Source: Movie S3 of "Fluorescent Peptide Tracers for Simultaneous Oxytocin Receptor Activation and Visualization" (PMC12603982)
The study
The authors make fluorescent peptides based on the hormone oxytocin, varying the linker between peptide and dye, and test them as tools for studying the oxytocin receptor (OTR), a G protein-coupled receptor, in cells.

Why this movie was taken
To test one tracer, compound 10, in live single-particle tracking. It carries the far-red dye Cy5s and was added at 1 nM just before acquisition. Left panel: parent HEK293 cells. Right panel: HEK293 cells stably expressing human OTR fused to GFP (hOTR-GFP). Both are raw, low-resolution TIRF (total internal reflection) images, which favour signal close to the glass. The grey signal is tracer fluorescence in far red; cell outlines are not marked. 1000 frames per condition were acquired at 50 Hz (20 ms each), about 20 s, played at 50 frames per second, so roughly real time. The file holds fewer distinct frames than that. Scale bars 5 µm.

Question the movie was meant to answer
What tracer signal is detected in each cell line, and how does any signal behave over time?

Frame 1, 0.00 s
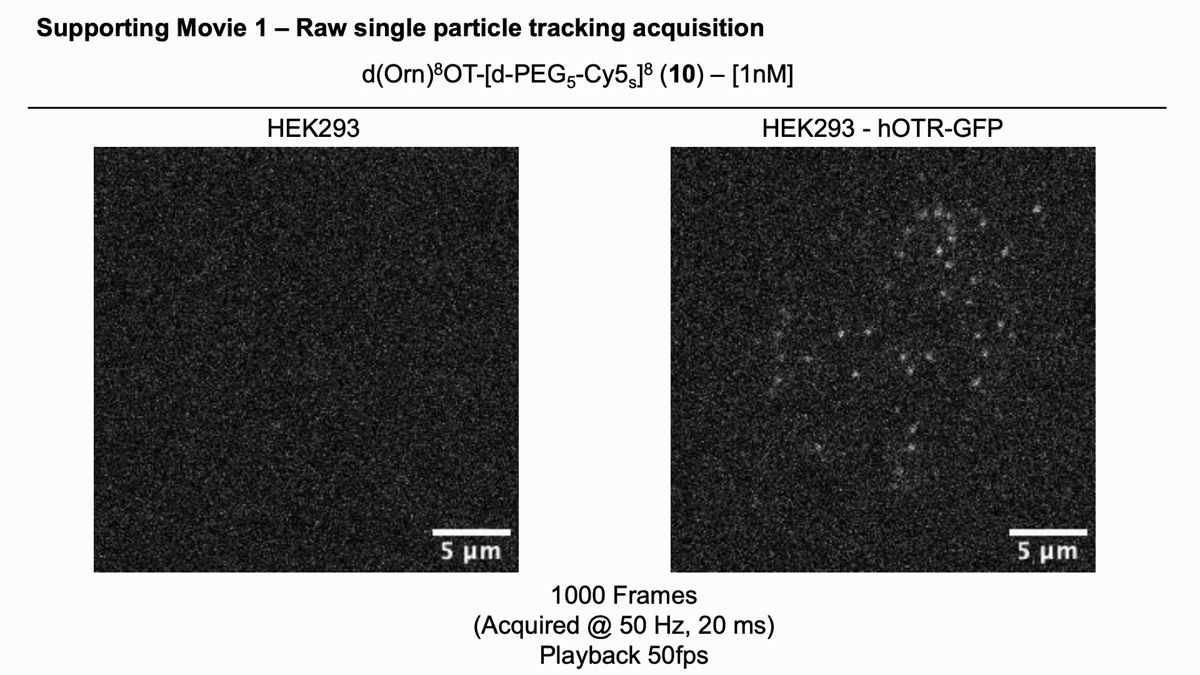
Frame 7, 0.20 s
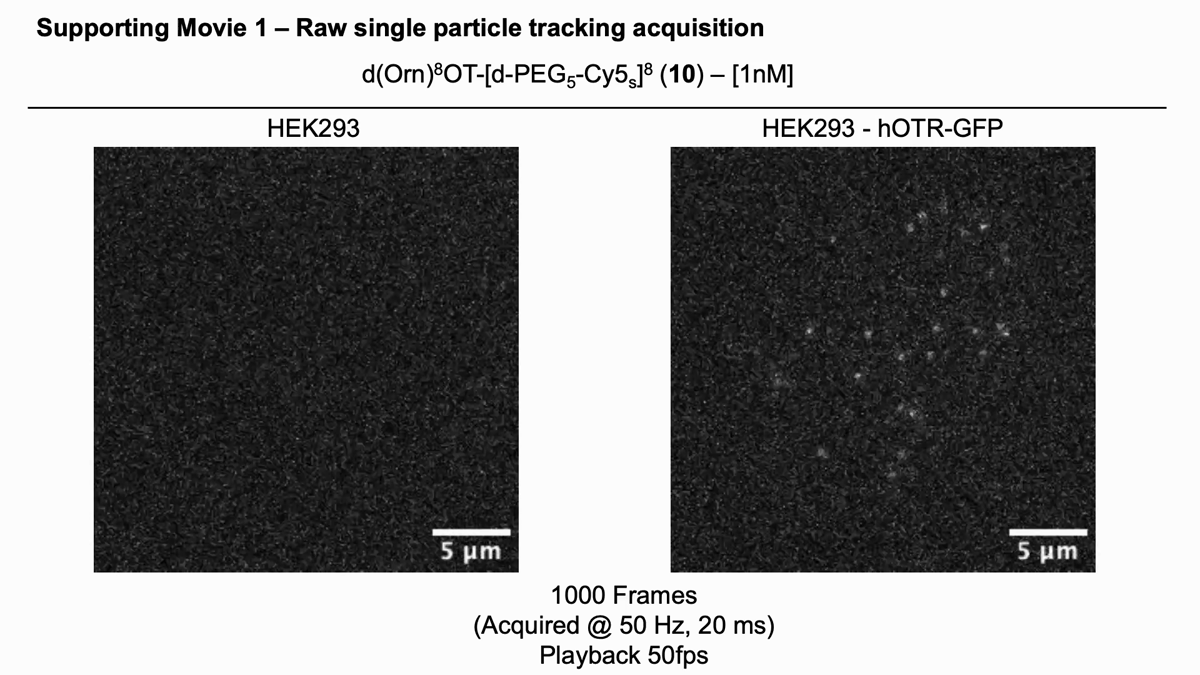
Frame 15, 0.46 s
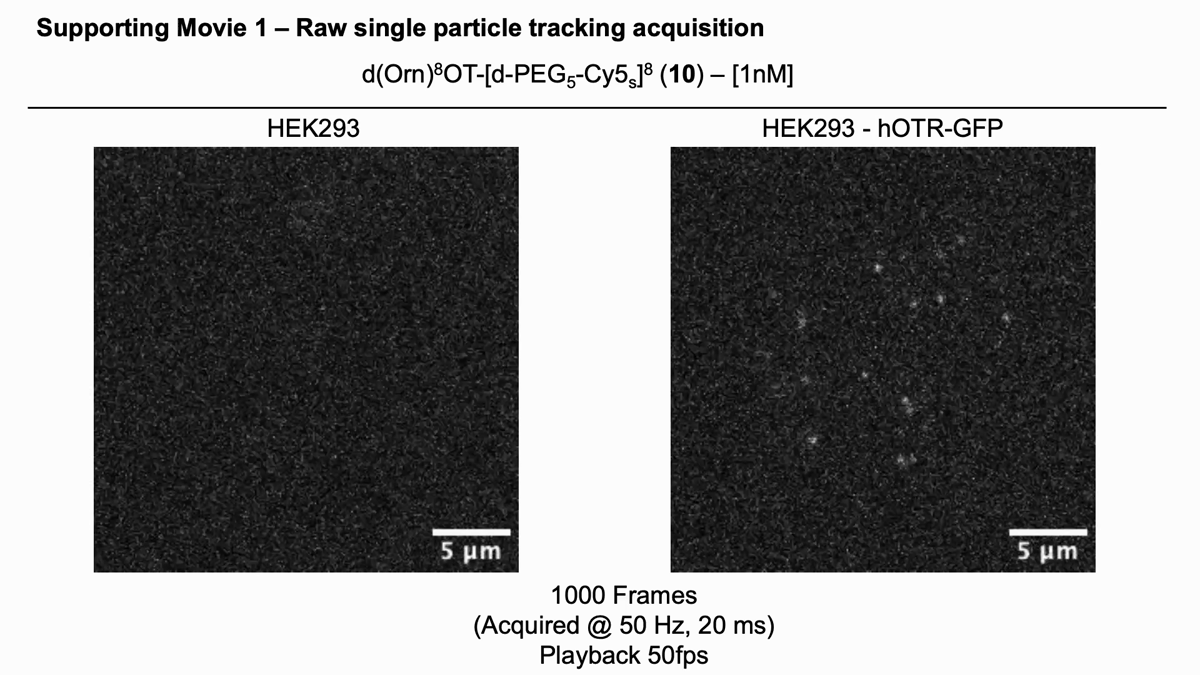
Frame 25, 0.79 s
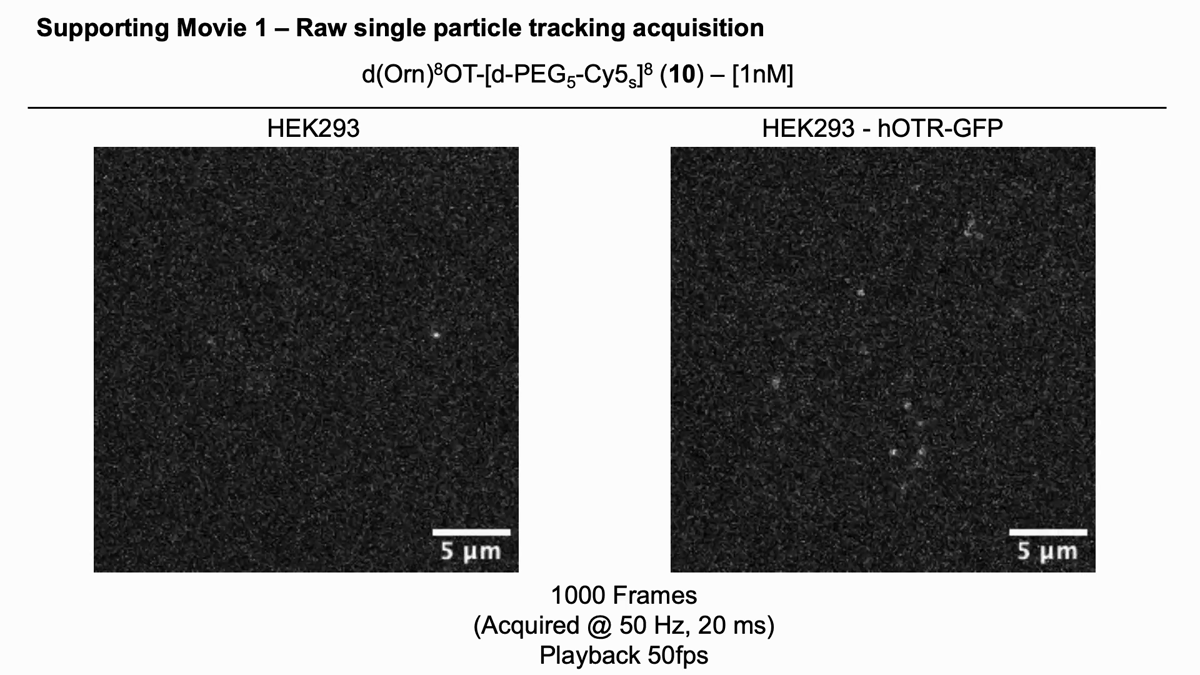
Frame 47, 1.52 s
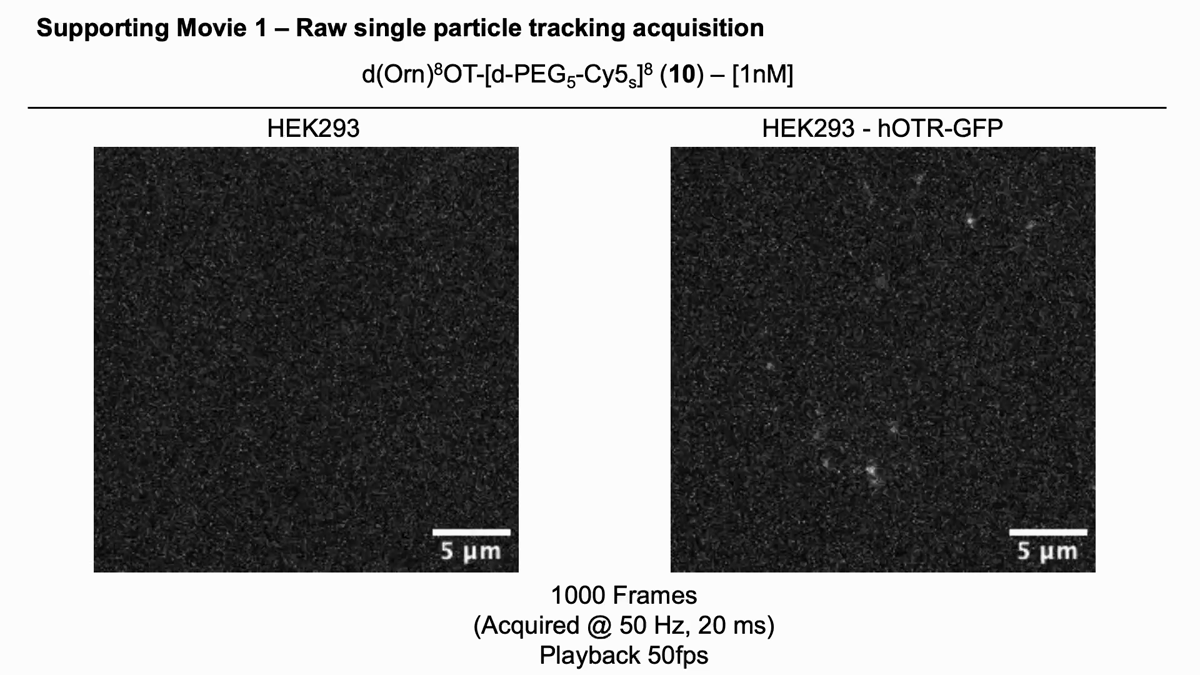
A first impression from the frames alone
The prebound pool equals only about 1-2 s of later arrivals, which does not fit simple long-lived binding. Seen: roughly 33 puncta at the start fall with a time constant near 0.4 s to a plateau of about nine that lasts 20 s. Inference: holding nine puncta against that loss rate needs about 9/0.4, or some 20, appearances per second over the cell. At that rate the starting pool would build up in about 1.5 s, yet tracer was almost certainly present longer than that before frame 1. If most appearances were new binding by a slowly dissociating agonist, far more puncta should have been waiting at the start. So either residence without light is only seconds (for example many receptors in a low-affinity, G-protein-uncoupled state), or most appearances are complexes becoming visible again (dark-state recovery, or movement into the TIRF layer), or the sample was already partly bleached during focusing. The notes list these sources but do not use the starting count to constrain them.

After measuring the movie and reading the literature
Starting glow equals seconds of later tracer arrivals
In the one receptor-bearing cell filmed, about 38 glowing hormone tracers fade within half a second to about nine that are constantly replaced, so the starting set is worth only one to two seconds of arrivals; this could simply mean that the cell was already lit before the clip, and does not show that binding is brief.

What cannot be tested comes first. There is one receptor-expressing cell, one light onset, no dark gap, no wash-out, and no record of whether the laser was on before frame 1. The cause below is inference.

What is seen is solid for that cell. Thirty-eight tracer puncta fall with a time constant of 0.43 s to a plateau of nine that stays flat for 20 s. Unthresholded light falls equally fast, and the one parental field shows no burst. So the starting pool is small compared with later supply: 1.8 s of arrivals by the finder's arithmetic (95% 1.2 to 2.6 s).

The finder's arrival rate is probably too low. Tracking gives 44 new tracks per second. Simulations at 20 per second return only 24.5, while 45 per second with a 0.26 s lifetime fits the later tracks. The pool is then nearer 0.8 s. The same simulation decays slightly too fast at the start, and initial spots do outlive later ones over all tracks (p = 0.006), so a single loss process is not proven.

The conflict with long-lived binding does not follow. The count is exponentially sensitive to earlier light: one unseen second of laser would have reduced about 280 puncta to 37. The authors chose a laser power at which the dye was visible only briefly before bleaching, and the legend does not say which 1000 of 16,000 frames are shown. Bleaching with steady new labelling, after some earlier illumination, is my best explanation at about 55%. The first reader listed this possibility, which is why I call the interpretation partly supported.

Other sources remain. Return of the same dye within 2 s could account for about a fifth of arrivals: the measured excess is 0.107 per birth (95% 0.04 to 0.18), and the test recovers only about half of injected events. Slower recovery is untested. Entry of bound tracer from unlit membrane fits the denser births near the cell edge, but diffusion before bleaching reaches only about 0.6 um; a deeper starting pool is significant in tracks (p = 0.018) and not in detections. Seconds-long residence is possible for a low-affinity state but sits badly with the 6.0 nM Ki.

The paper neither plots nor discusses counts over time. The nearest work I opened, exchangeable HaloTag ligands at 1 nM, shows the same bleaching and replenishment. What is left as new is a rough numerical budget for one oxytocin-tracer cell. Repeating with controlled dark gaps of 0.5 to 60 s would decide between brief binding and earlier bleaching.

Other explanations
1. Dark residence of only 1-2 s (low-affinity receptor state), about 15%. Untested. For: it would cap the pool directly; the excess of short later tracks fits brief visits, or tracking breaks. Against: Ki of compound 10 is 6.0 nM in membranes; with 1-2 s residence this needs an association rate near 1e8 per M per s (inference), unusually fast. A state with Kd about 60-100 nM would escape this objection.
2. Return of the same dye (dark state), about 8% as the main source. Measured excess of births near a recent loss, 0.2-2 s earlier: 0.107 per birth (95% 0.04-0.18). Injected reappearances were recovered at only about 50-60%, so the true share could be about 20% (roughly 7-35%), part of it tracking gaps (0.04 lies at 0.2-0.33 s). This is a real contribution against my reading, but not most arrivals. Recovery slower than 2 s is untested.
3. Bound tracer moving in from unlit membrane, about 12%. For: births per area fall from 0.22 to 0.06 per um2 per s between 1-2 and 6-7 um from the edge, and tracked starting spots lie deeper (3.1 vs 2.2 um, p = 0.018). Against: with D = 0.2 um2/s and 0.43 s, entry reaches about 0.6 um. Detection-level comparison of depth is not significant at any of 5 thresholds (KS p 0.25-0.40). Vertical entry by vesicles is untested.
4. Tracer reaching the cell only 1-2 s before frame 1, about 7%. "Immediately" in the text allows it. No rise in arrivals over 20 s, but the test is loose.
5. Detection or compression artefact, about 3%: the light-based decay and the quiet parental field speak against it.

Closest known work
Nearest: PMC11701368 (opened). SPT with exchangeable HaloTag ligands at 1 nM. Same: bleaching-limited tracks under 1 s, counts kept up by exchange, loss when the label cannot be replaced, and edge enrichment when bleached molecules are replaced from the apical membrane. Differs: a tag with known 1-2 s binding rather than an agonist on a receptor; the passages I read do not use the first-frame pool to bound residence.
PMC4799371 (opened at passages): uPAINT at 1 nM with monomeric streptavidin, koff about 1e-3 per s: the method works with a slowly leaving probe. Differs: neuronal adhesion proteins, no pool budget.
PMC3605596 (opened at passages): single labelled M2 receptors by TIRF, density extrapolated using the bleaching rate. Differs: no arrival budget.
PMC8583718 (not opened, abstract): review of labels replenished from the medium.
Left as new: only the numerical starting-pool budget for this oxytocin tracer in 1 cell; I found none in ten searches.

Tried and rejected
First count had wrong panel edges, adding about 25 false border spots; redone. First reappearance tests used a shuffle that inflated the null by self-pairs; replaced by a long-lag reference with injected positives and block bootstrap. First simulations began with too few detected spots (24-32); repeated with matched starting counts. A mixture with very brief (0.08 s) visits does not fit (long births 17.6/s against 24). My own earlier statement that dark-state return was nearly excluded was too strong once the recovery efficiency was counted. Hidden out-of-focus starting light: present, tau 0.34 s, lowers the start-to-plateau ratio but does not reverse it. Duplicate frames: none.

